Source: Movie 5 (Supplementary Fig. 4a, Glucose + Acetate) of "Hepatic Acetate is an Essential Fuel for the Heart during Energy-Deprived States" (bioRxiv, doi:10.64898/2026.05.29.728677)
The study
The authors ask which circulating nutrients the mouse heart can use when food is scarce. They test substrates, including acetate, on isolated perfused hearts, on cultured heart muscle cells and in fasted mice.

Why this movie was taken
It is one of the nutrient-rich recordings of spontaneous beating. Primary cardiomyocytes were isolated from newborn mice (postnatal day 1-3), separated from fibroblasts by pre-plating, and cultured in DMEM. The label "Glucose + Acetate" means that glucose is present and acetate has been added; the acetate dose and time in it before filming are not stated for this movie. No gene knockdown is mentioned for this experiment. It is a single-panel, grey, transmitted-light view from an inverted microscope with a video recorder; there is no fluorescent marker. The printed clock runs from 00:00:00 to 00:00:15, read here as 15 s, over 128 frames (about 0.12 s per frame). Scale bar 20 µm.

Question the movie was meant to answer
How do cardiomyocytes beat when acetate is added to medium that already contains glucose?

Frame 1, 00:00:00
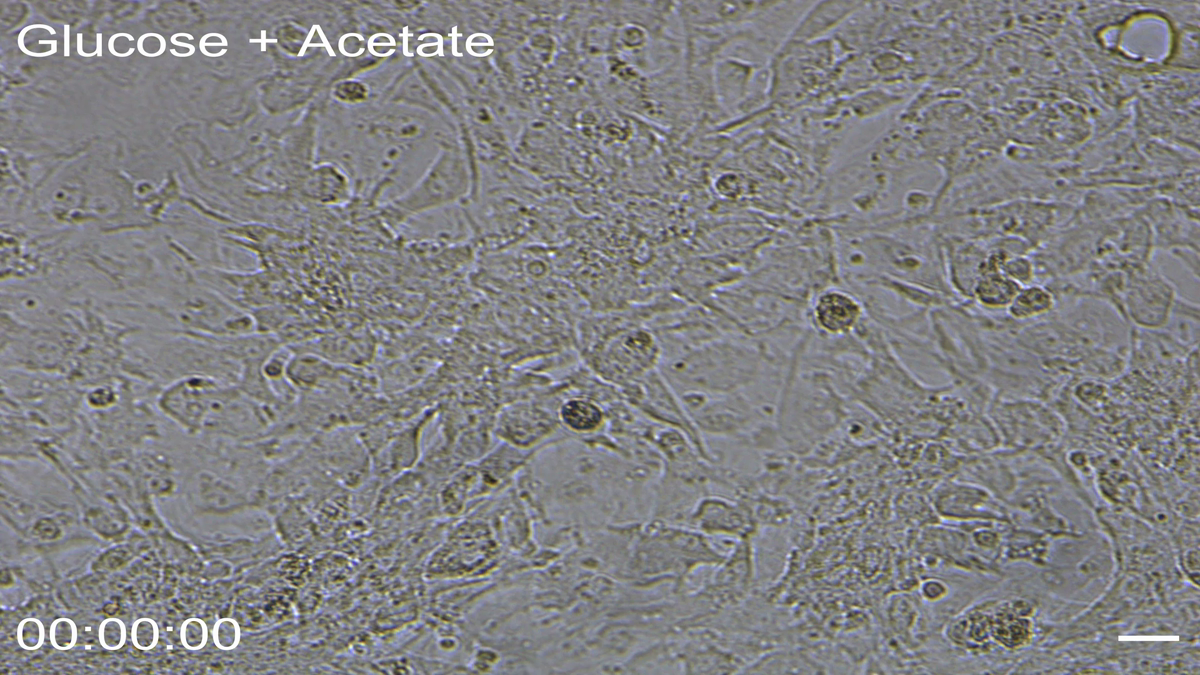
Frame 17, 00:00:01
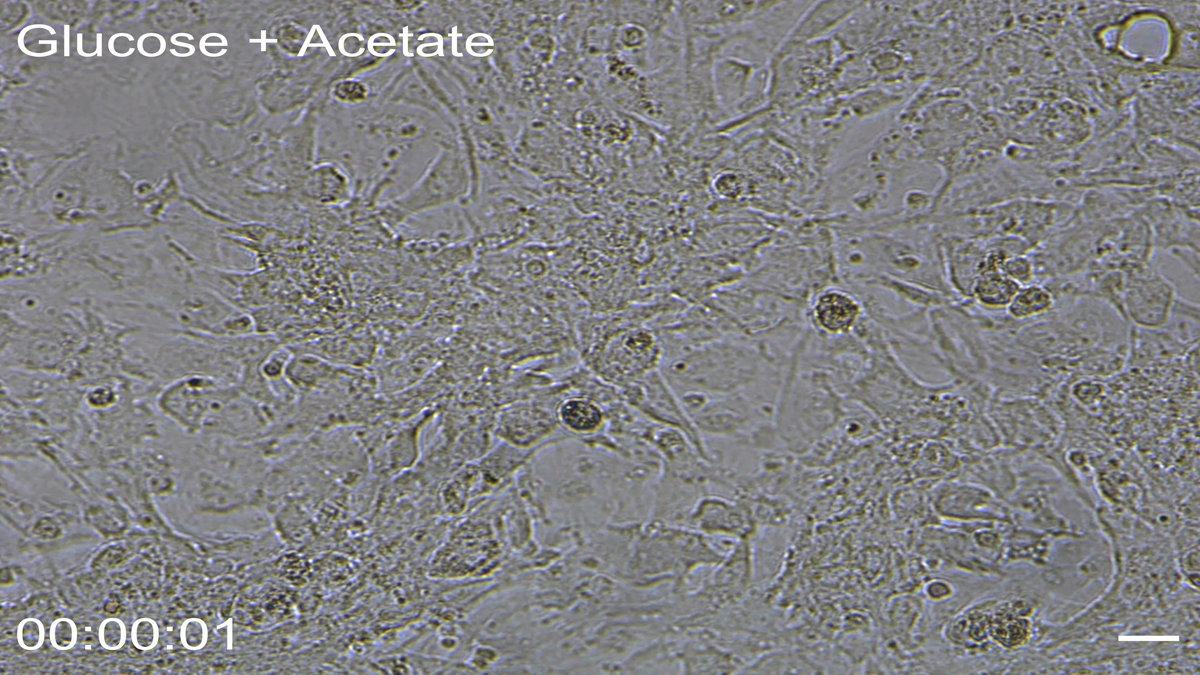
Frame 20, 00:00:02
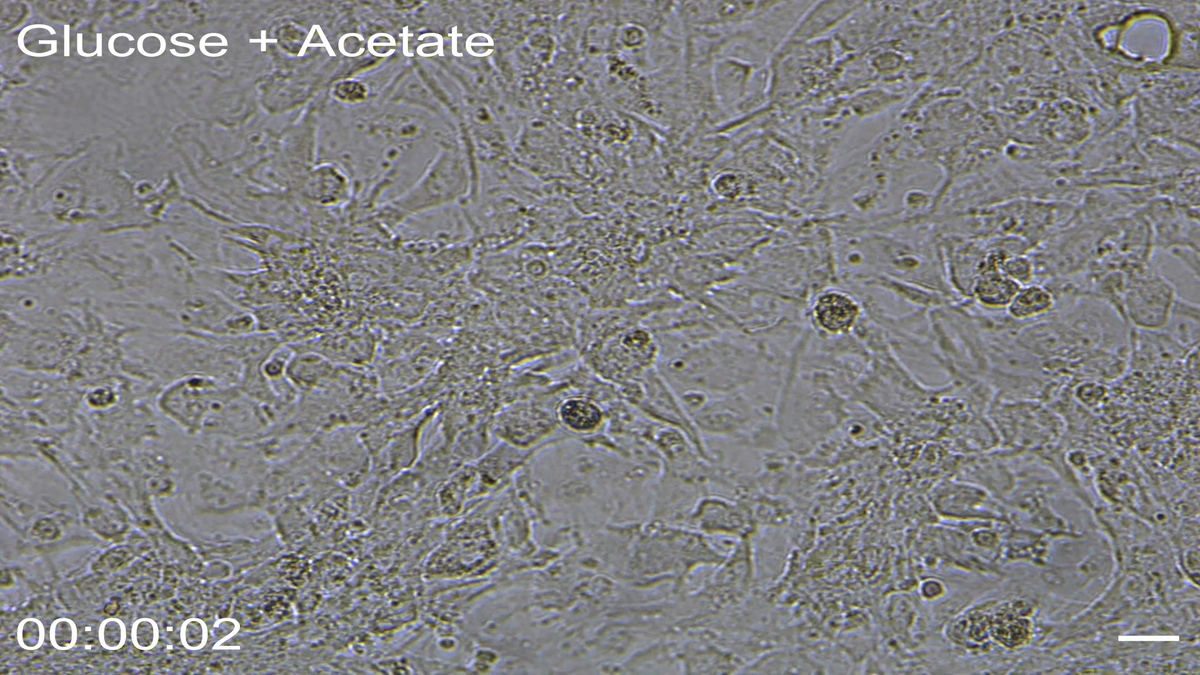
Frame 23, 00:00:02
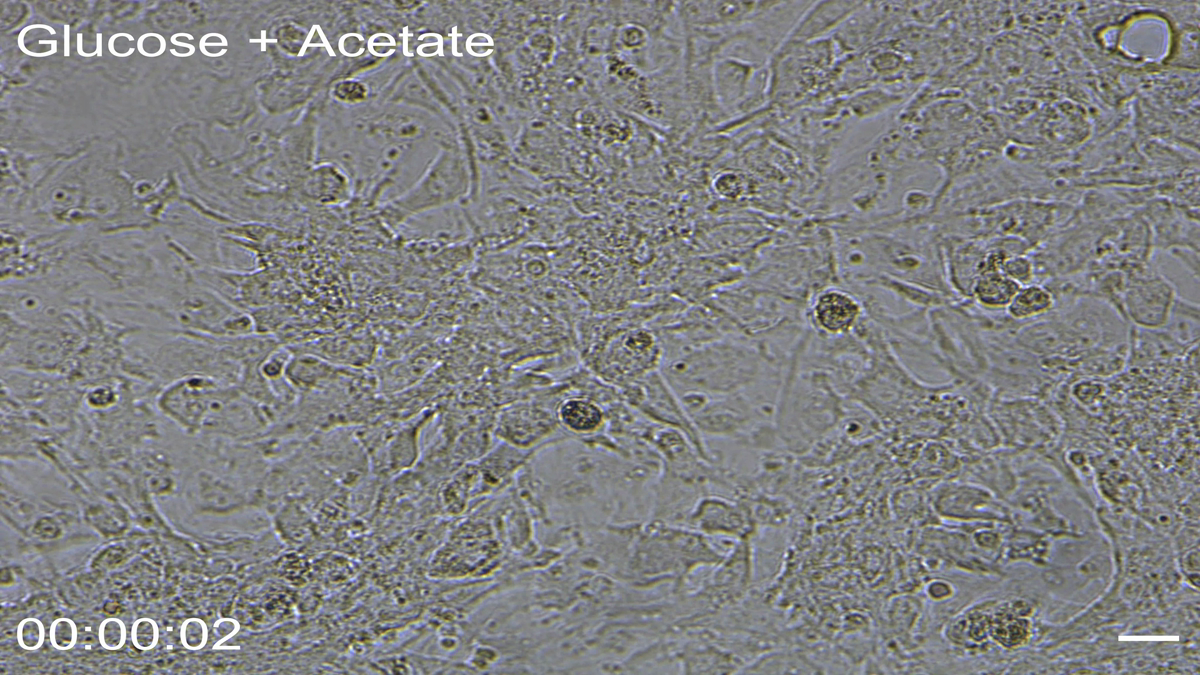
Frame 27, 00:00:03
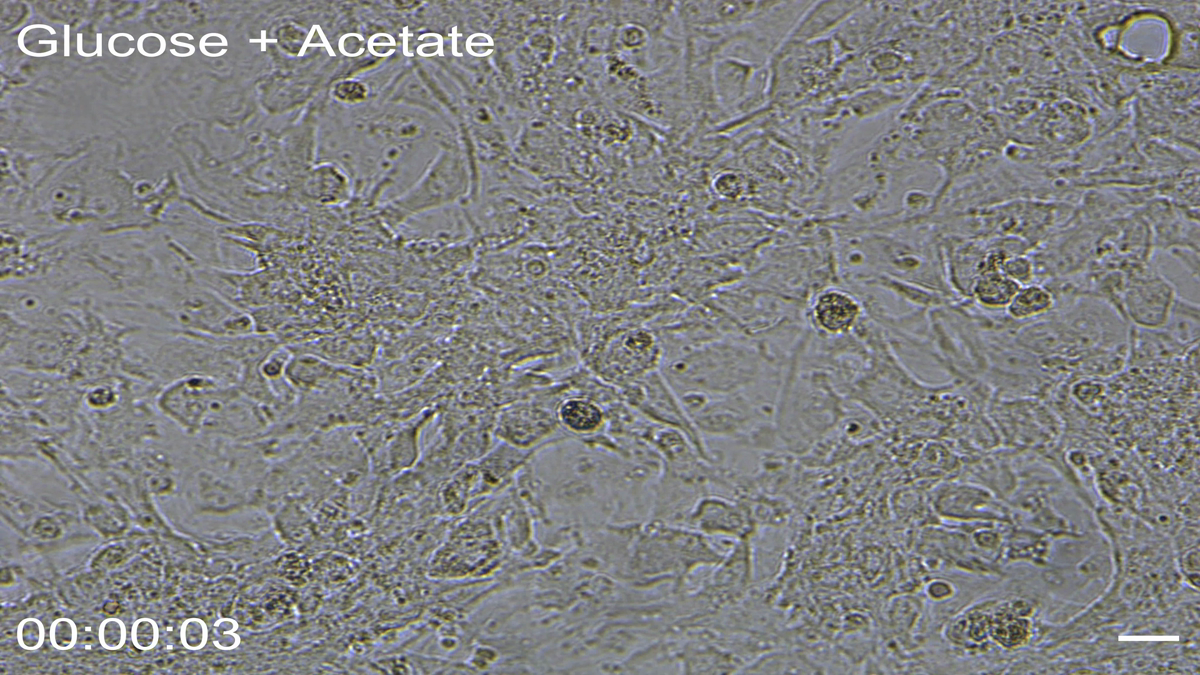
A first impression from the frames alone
The two groups go from in step to nearly opposite and back within 15 s. Seen: the groups mostly shorten together up to about 4 s, are often caught in opposite states between about 4 and 11 s, and shorten together again from about 12 s. The frame on which the sheet is contracted also changes: even frames early (20, 36, 46), odd frames in the middle (95 for all, 79 mainly for the lower-right), then even again (106, 110, 120). So at least two shifts of phase relative to the camera occurred. At about two frames per beat, a lag of one frame is close to half a cycle, more than a small fixed conduction delay would give if the frames are evenly spaced. Inference: the coupling delay could vary with time, or two pacemakers with close rates could slip and recapture each other. A constant small delay sampled at a drifting phase is the simpler rival and could explain part of it.

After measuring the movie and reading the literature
Apparent loss of beat synchrony is slow filming
Two patches of heart cells seem to drift out of step and back, but in this one movie they keep a nearly fixed short delay; the camera takes only about two pictures per beat and catches different parts of the cycle at different times.

Two things first. A single constant beat rate does not reproduce the traces, with even frames or rounded frame times. And the decisive biological test, fast filming for minutes with and without gap-junction block, cannot be run on these files. The claim is therefore narrow: in this one movie, the lag between two groups does not change by 0.05 of a cycle or more.

The appearance is real. Upper tissue (left patch, centre, upper right) and lower tissue (lower right, lower left) correlate at 0.87-0.89 early, 0.53-0.62 in the middle and about 0.85 late. In 27 of 128 frames one group is more than half shortened and the other is not; 18 of these lie in frames 34-100, but four are earlier and five later.

The lag does not follow. Fitted in windows of 15 frames, it stays within a range of 0.025 cycle in 8 of 8 windows. Simulated movies through the same steps gave 0.005-0.030 for a fixed lag, at least 0.050 for a small step and at least 0.465 for a slip of one beat. Without any fitted curve, 25 of 31 early and late contracted frames lie close to some middle frame, as a fixed lag predicts (82%) and a 0.1-cycle step does not (32%). My earlier argument, that all points fall on one loop, is weaker than it looks: 75 of 75 do, but a simulated step nearly does too.

What changes is where on the beat the camera looks. Early and late, frames mostly catch both groups short. In the middle many catch the onset, when only the lower tissue has begun, or the end, when the upper tissue is still short. Upper tissue also stays short longer, which enlarges the contrast. Half-rise time shifts smoothly from bottom to top over 159 blocks. One wave from below is the likely cause, but that is inferred.

Against this reading: the late segment alone is loose (95% -0.13 to 0.01), and early and middle lags differ by about 0.015 cycle, at the limit of the method. Whether frame times or beat intervals are uneven is undecided.

Three of three other movies opened show the same waxing and waning, two without acetate, so it is not specific to acetate. The lag was constant in two; in Movie 1 the last third was undetermined.

The figures of the cultures (S4, 2, S5) show rates only. PMC6895104 already states the sampling limit. What remains is a caution: at two frames per beat, neither synchrony nor rate can be read by eye.

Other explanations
(a) Coupling delay changing by 0.05 cycle or more: for it, the frame-by-frame look and the loose late segment; against it, the window range of 0.025 against at least 0.050 simulated. About 2%.
(b) Two pacemakers slipping a cycle and recapturing: the simulated slip gives a window range of 0.465 or more; observed 0.025. About 1%. A slip completed between two neighbouring frames is invisible at this rate.
(c) A lag change of about 0.01-0.02 cycle (a few ms): middle slightly above early, but the fixed-lag simulation spans as much, and baselines and focus drift could produce it. About 4%; not resolvable.
(d) Uneven beat intervals of one pacemaker or uneven frame times: single-frame phase steps cluster near 0.54-0.57 and 0.22-0.26, which hints at frame timing, but relaxed frames carry no phase. Undecided; either is compatible with the main explanation.
(e) Splice or dropped frames around 93-103: not excluded; it would change sampling parity but not the lag within a frame.

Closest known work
Nearest opened: PMC6895104 (key-word passages). Beating cardiomyocyte tissue filmed at 5 frames/s; maps contraction origins, propagation and synchrony, and states the sampling limit (5 FPS to about 150 BPM) and the need for faster filming to resolve contraction phase. Same: ordered spread and the sampling limit. Differs: 75 BPM tissue, no apparent synchrony change from strobing reported in the passages read. Left as new: only this worked example of the artefact, no biology.
PMC4452796 (key-word passages): neonatal rat monolayers whose activation sites and intervals really vary, over several mm. Differs: real instability; none above 0.05 cycle seen here.
PMC8178324 (opening in search result only): cardiomyocyte clusters share one beat interval.

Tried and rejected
Unsigned principal components gave spurious negative correlations (re-oriented). Held-out polar loop fit failed for the middle segment (radial rms 0.193; 0.049 and 0.030 for the others), as early and late frames leave gaps on the loop. Falling-branch residuals of +0.125 early and +0.096 late against the middle curve went against a fixed lag; I read them as extrapolation near full contraction (inference). Mispairing by 10 or 14 frames gives a loop distance of only 0.045, because the sampling pattern nearly repeats, so mispairing by 2 frames (0.12) overstates that contrast. The first control imposed lags on fixed waveforms and was too easy; the end-to-end control showed that loop distance alone is weak and that segment averages miss a symmetric slip, so the claim now rests on windows and unfitted neighbours. Six of 31 outer frames miss the 0.1 limit (6, 12, 16, 30, 110, 120; distances 0.10-0.20). Predicting other blocks from distant frames gave R2 0.74 here, below 0.90 in Movie 4. Constant-rate fits failed.

